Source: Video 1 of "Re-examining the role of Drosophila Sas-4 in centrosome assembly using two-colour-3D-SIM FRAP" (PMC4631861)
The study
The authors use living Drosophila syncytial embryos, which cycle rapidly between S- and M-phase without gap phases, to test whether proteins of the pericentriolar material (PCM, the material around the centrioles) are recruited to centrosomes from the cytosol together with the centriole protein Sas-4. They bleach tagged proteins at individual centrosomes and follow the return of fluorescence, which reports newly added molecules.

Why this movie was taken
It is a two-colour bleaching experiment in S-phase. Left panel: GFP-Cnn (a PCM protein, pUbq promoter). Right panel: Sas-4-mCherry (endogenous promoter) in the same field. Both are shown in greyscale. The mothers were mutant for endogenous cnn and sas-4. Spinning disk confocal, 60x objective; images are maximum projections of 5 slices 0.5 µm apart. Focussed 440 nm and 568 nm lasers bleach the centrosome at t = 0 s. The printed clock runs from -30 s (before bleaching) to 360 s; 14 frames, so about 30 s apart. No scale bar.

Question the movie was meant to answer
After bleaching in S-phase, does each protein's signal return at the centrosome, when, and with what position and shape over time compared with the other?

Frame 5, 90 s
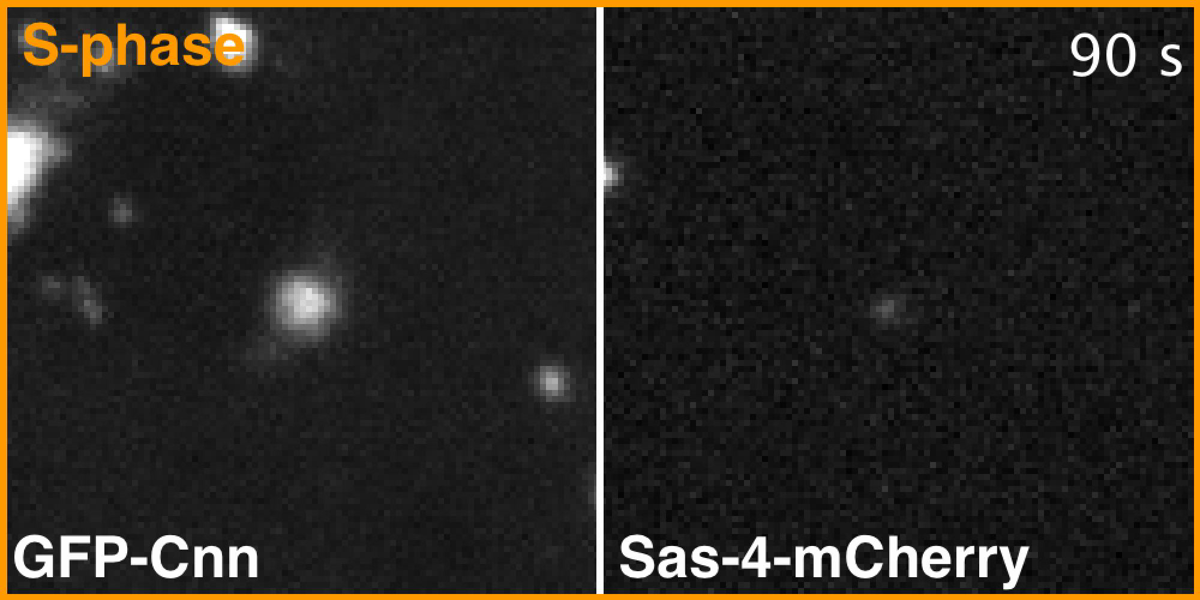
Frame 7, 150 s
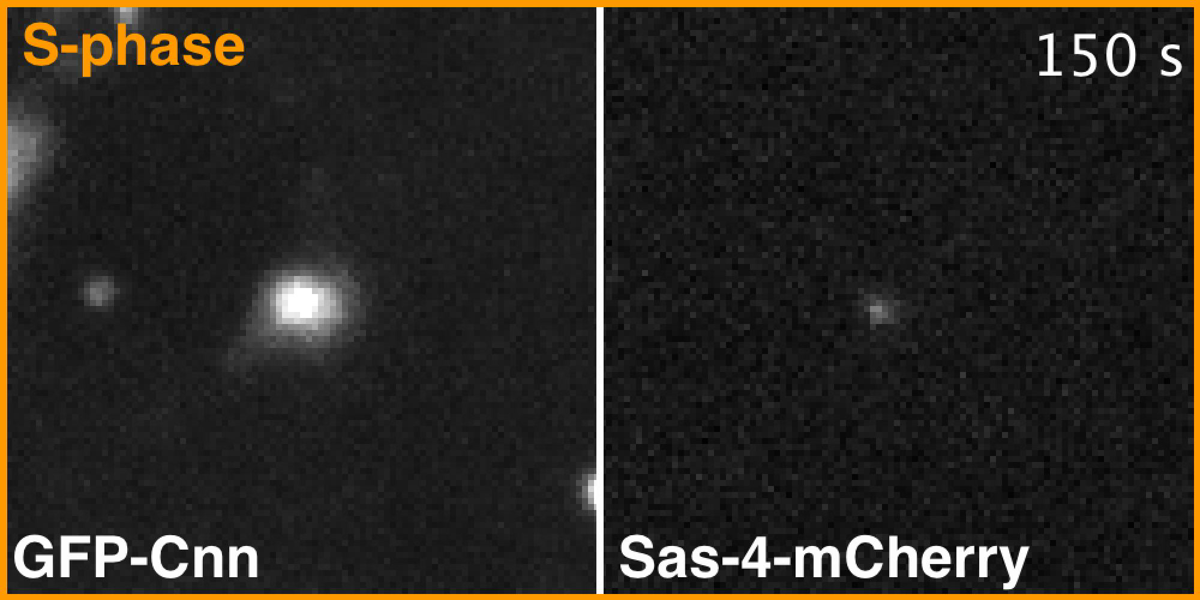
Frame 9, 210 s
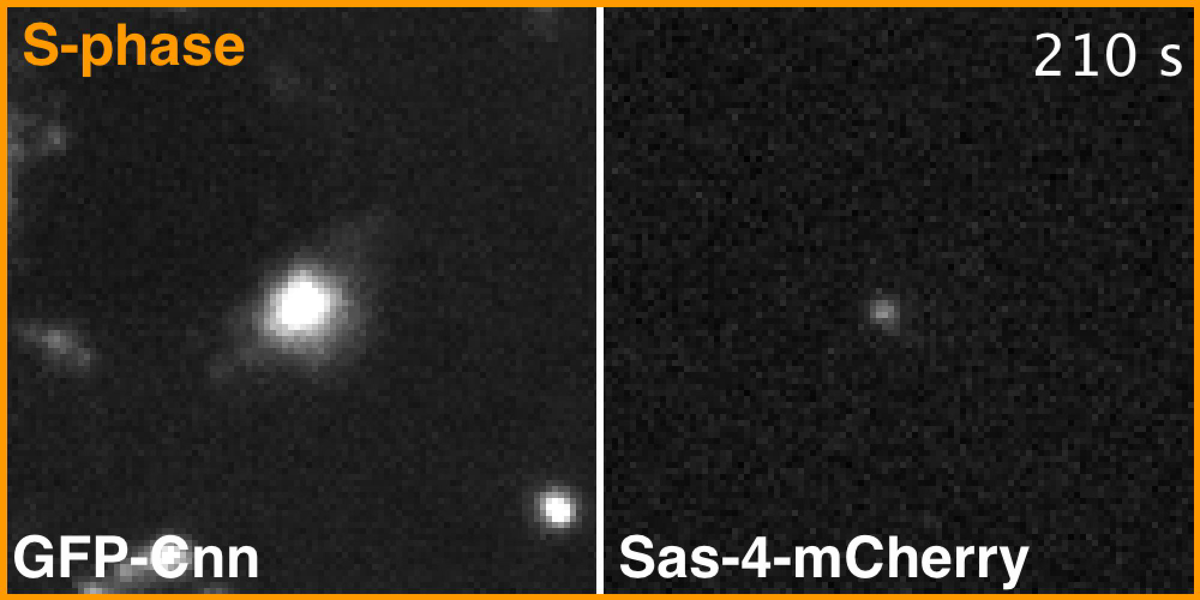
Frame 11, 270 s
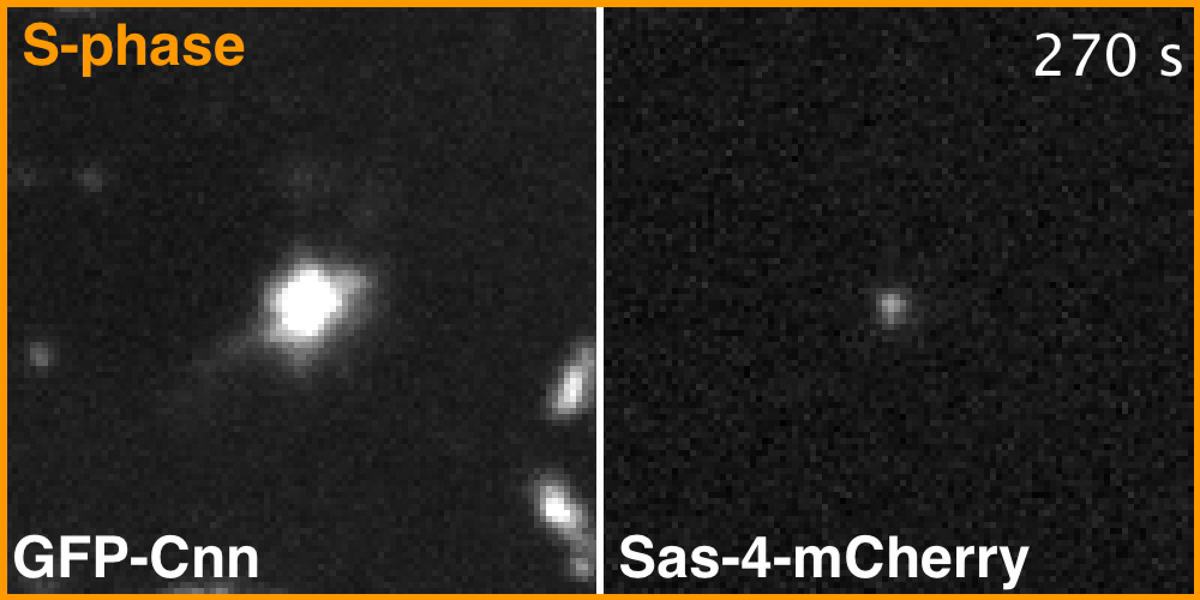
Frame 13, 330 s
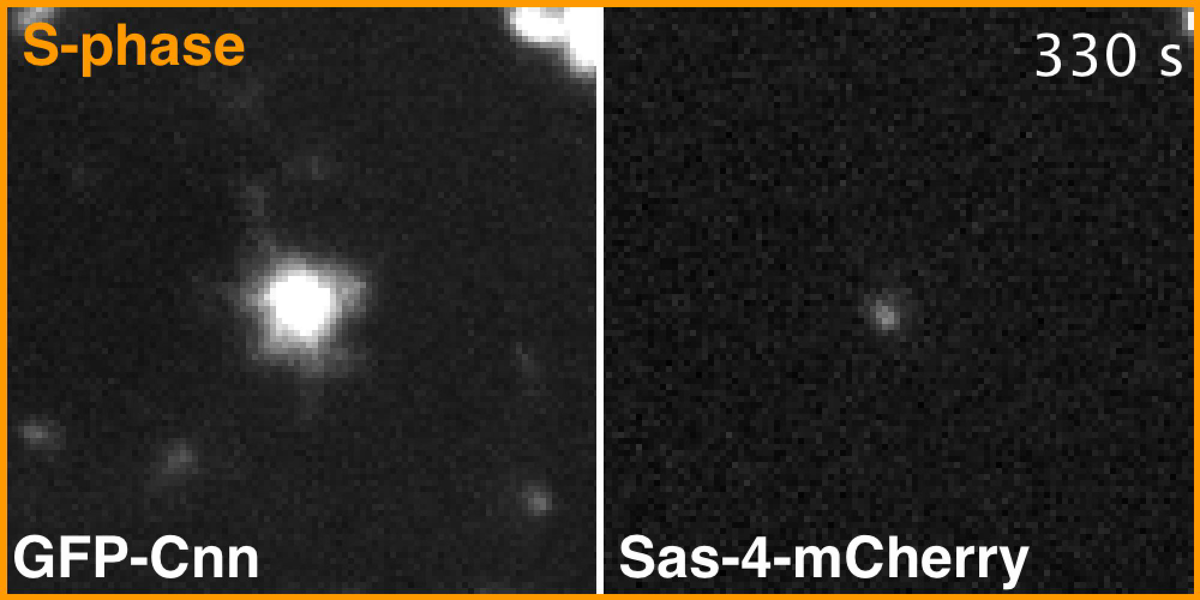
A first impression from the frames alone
Recovered Sas-4 sits beside the recovered Cnn peak, by more than before bleaching. In the frames, from 60 s to 360 s the new Sas-4 spot stays to the same side of the new Cnn peak. At -30 s both unbleached centrosomes show a smaller offset to that side. At 0 and 30 s the neighbour does not show the sideways offset of the later target, although its Cnn is clipped. Inference: a fixed channel shift probably explains part of it. The extra could be new Sas-4 in a daughter centriole and new Cnn around the mother. Other work shows Cnn being added around the mother and Sas-4 joining growing daughters. If real, the two assembly sites would be partly visible even on a spinning disk. The offset depends on position in the field and on a dim spot, so confidence is low.

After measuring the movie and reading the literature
New Sas-4 appears beside new Cnn, as published
In this one bleached centrosome the returning Sas-4 spot sits about 0.2–0.3 µm to one side of the returning Cnn cloud, which the source paper already reports and explains: new Sas-4 joins the growing daughter centriole while Cnn is added around the mother.

When a centrosome in a fly embryo is bleached during S-phase, two things are being built at it: a daughter centriole beside the mother, and pericentriolar material around the mother. The first reader noticed that the returned Sas-4 spot does not sit on the returned Cnn cloud, by more than before bleaching. It is there, in the one bleached centrosome of this movie.

Sas-4 lies 3.1 px, or 0.32 µm, from the Cnn centre over 60–360 s, on the left in 11 of 11 frames. Three ways of finding the Cnn centre agree. The offset is full size at 60 and 90 s, when Cnn is unclipped, and survives artificial clipping. Compared with its own pre-bleach position the excess is 2.35 px; against the mean of three unbleached fits it is 1.97 px, or 0.21 µm. These references are clipped and scattered, so the match to the published 0.21 µm may be luck. The neighbour also has a small leftward offset at 0 s, contrary to the first reader.

The other movies are mixed. Video 2 (Spd-2) agrees weakly, with an excess of 0.73 px. In Video 4 two recovered centrosomes show 1.8 and 2.5 px against 0.4 px in unbleached ones. In Video 3 two show only 1.1 and 0.8 px, no more than the references. In both, the sisters point the same way, as a channel shift would make them. The excess in Videos 1 and 2 also points the same way as the shared shift. From the movies alone, then, registration is not excluded as a large part, and the cause is untested: there are no beads and no mother marker.

The source paper supplies those tests. It states that the recovering signals were not aligned, corrects with 977 beads, plots each centrosome with scattered directions (Fig. 1H), and reports 0.21 µm for Cnn–Sas-4, 0.17 µm for Spd-2–Sas-4 and 0.05 µm for Spd-2–Cnn. This centrosome appears, mirrored, in Fig. 1B. Fig. 2 shows that Sas-4 waits for the next S-phase. 3D-SIM FRAP shows Sas-4 returning at one focus, at the daughter's distance from the mother's Asl ring, n = 25. Earlier papers gave the two halves.

So new Sas-4 entering the daughter, beside Cnn laid down around the mother, is the best explanation. The paper does not plot the later course. Here the sideways offset falls from 3.5 to 2.6 px, but Video 2 shows no such fall, so I would not build on it. The finding is real, its interpretation is supported by the paper's own tests, and it is already published there.

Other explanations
1. Channel misregistration alone. For: unbleached centrosomes in Videos 1 and 2 share a leftward shift of about 1 px; the excess in both has that direction; Video 3 offsets are no larger than references; sisters in Videos 3 and 4 agree in direction. Against: the paper's beads give only 0.058 µm, about 0.55 px, and the same centrosome in the same field position moved by 2.35 px after bleaching. About 6% as the whole explanation.
2. Movement between sequential channel exposures. In Video 2 the neighbour moves up to about 6.5 px per 30 s relative to the target, enough for the roughly 0.5 px frame scatter, but not expected to hold one direction for 11 frames. The delay between channels is unknown to me. About 2%.
3. Saturated or lopsided Cnn. Not the cause of the post-bleach offset, which is full size in unclipped frames and survives artificial clipping. It can distort the pre-bleach references, and so the size of the excess. About 3%.
4. Sas-4 returning at the mother with Cnn added off-centre. Contradicted by 3D-SIM FRAP with Asl and Spd-2. About 1%.

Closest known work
PMC4631861 (source, opened) is nearest: same experiment, same offset, same explanation, bead-corrected and tested by 3D-SIM. Left over: only the 60–360 s course of the offset, which it does not plot (it quantifies 60 s and shows images to 180 s).
PMC4046630 (Novak 2014, passages opened): DSas-4 is incorporated into daughter centrioles in S phase while Asl is not; the passages read show no Cnn–Sas-4 offset.
PMC4175739 (Conduit 2014, passages opened): Spd-2 and Cnn incorporated around mother centrioles, by 3D-SIM FRAP; the passages read show no Sas-4 offset.

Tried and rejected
Clipping as the cause (artificial clipping); choice of centre estimator (three agree); fixed shift as the full cause (own pre-bleach position and neighbours); motion as the cause of a steady direction. Target frames at 0 and 30 s were not used because the Sas-4 fit there is noise or very uncertain. Automatic fits in Videos 3–4 that mis-paired centrosomes or hit text and edges were dropped and the recovered centrosomes refitted by hand-given positions. The pre-bleach spot's long axis was not used for daughter direction: it lies at 136–147° in four of five unbleached spots from three movies, which suggests an optical or shared cause. The offset decline as a finding was rejected because Video 2 lacks it.

